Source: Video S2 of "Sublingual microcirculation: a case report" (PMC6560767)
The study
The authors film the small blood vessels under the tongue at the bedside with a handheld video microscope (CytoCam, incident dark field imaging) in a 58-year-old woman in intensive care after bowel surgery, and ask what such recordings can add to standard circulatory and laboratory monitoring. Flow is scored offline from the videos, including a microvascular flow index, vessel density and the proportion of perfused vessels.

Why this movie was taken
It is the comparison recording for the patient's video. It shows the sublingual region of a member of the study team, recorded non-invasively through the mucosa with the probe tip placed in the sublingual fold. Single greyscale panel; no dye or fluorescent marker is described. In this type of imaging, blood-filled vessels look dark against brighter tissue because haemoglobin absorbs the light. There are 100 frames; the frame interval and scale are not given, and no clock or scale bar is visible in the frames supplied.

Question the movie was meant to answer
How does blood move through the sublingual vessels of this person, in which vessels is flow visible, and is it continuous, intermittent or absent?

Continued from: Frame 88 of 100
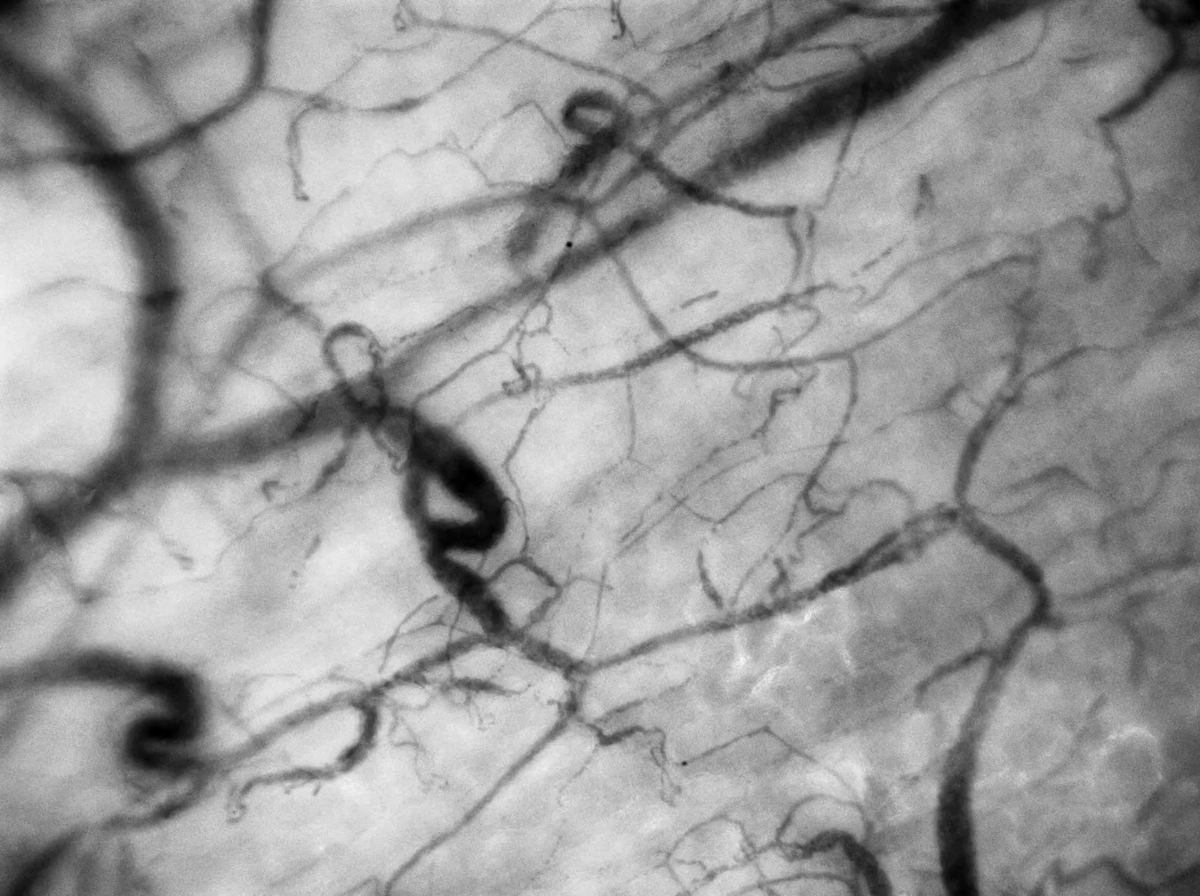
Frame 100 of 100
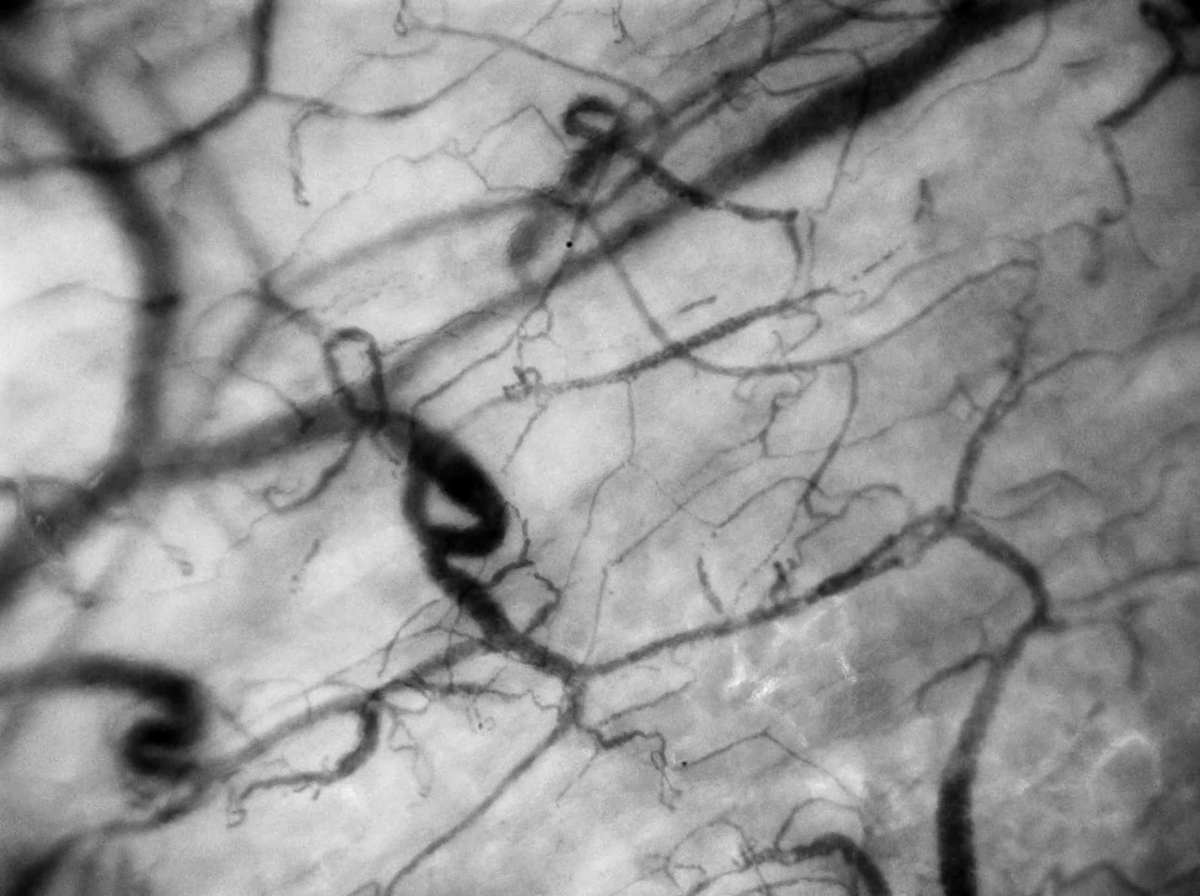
Blood in the upper trunk keeps drifting backward, away from the fork, by roughly a trunk width, and continues after the probe has nearly stopped sliding. Capillaries still run in their established directions meanwhile. The hooked capillary refills within a few frames as gaps pass the approaching capillary and crossing, and its wider limb forms one unbroken curve to the hairpin loop's base. The side path toward the small loop remains as a faint line. Another gap enters the small arch beside the coil and moves over its crown, and one travels along the curved segment toward the upper coiled vessel. The hairpin loop keeps cells around a granular crown.

Overall, the tracked capillaries carry continuing flow with variable haematocrit, although pauses shorter than a frame cannot be seen. The upper trunk instead carries slow, changing flow with near-stops and reversals, probably because the probe pressed on it. The isolated streak and spots never advanced. A curved file of cells above the branch leading to the far-side fork also kept its place throughout, so it is a second candidate for stalled flow. Flow in the trunk near its fork and in the broad trunk joining it remains unresolved.

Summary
Red cells carry oxygen through the capillary mesh beneath the sublingual mucosa, and the broader trunks, probably collecting venules, drain it. Haemoglobin shows only the red-cell columns, so plasma gaps look like breaks in open vessels. Vessel paths stayed stable while filling kept changing, and many gaps can be followed. They ran through the hooked capillary from the trunk crossing to the hairpin loop's base (17–28, 35–40, 64–70, 84–88). They crossed the small arch at the central coil's lower end from coil to outer limb (15–20, 40–45, 58–63, 82–86), and climbed the loop's limb nearer the coil (56–59, 79–81, 87–88). Trains in a side path fed the hook's wider limb (70–72, 84–86). The upper trunk behaved differently. Its granular column crept toward the fork, reversed slightly (31–37), resumed, almost stopped (50–53), sped up (54–69), slowed to near rest (79–87) and then moved backward (88–100). Uneven sharing of red cells at branch points probably explains the capillary variation.

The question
Flow is visible in most small vessels that can be judged. In the hooked capillary, small arch, hairpin loop, side path and the curved segment feeding the upper coil, gaps or trains advance in one consistent direction, so flow there is continuing with variable haematocrit; the capillary between the central coil and upper trunk also flows, too fast to read its direction. The vessel running down from the far-side fork carries steady flow away from it. The upper trunk's flow is slow and changeable, with near-stops and reversals. In image-quality scoring, changing or reversed flow in larger venules is a sign of probe pressure (PMC4722634), so this probably reflects the recording more than the person's physiology. Pressure effects are expected mainly in larger venular vessels (PMC4512989). The isolated spots and a curved file of cells near the far-side branch never advanced, so flow there is absent or very slow, unless their vessels run out of focus. Flow in the trunk near its fork and in the broad trunk joining it cannot be read, and the frame interval is unknown, so speeds stay relative.

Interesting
1. The upper trunk stops and reverses while the capillaries keep their direction. Probe pressure is the likely cause, because the restart (54) and the second reversal (88) came near probe movements, but a swing in venous pressure could do the same; I am confident of the reversal and moderately confident of the cause. Recording probe force, breathing and heartbeat with the video would separate them.

2. A pale, mottled strip in the branch leading to the far-side fork holds separate clumps that creep slowly toward the central coil, while the vessel below the fork flows steadily away. The clumps may be loosely aggregated red cells in sluggish flow. Confidence is moderate for the creep and low for aggregation; easing the probe should disperse them if this is right.

3. The coiled vessels keep their shape throughout (1–100) while blood passes through: texture in the central coil moves from its lower end toward the trunk, clearest at 31–59. Coils might give slack when the tongue stretches, or reflect remodelling. Their function is a guess; imaging at different tongue positions would test whether they uncoil under stretch.

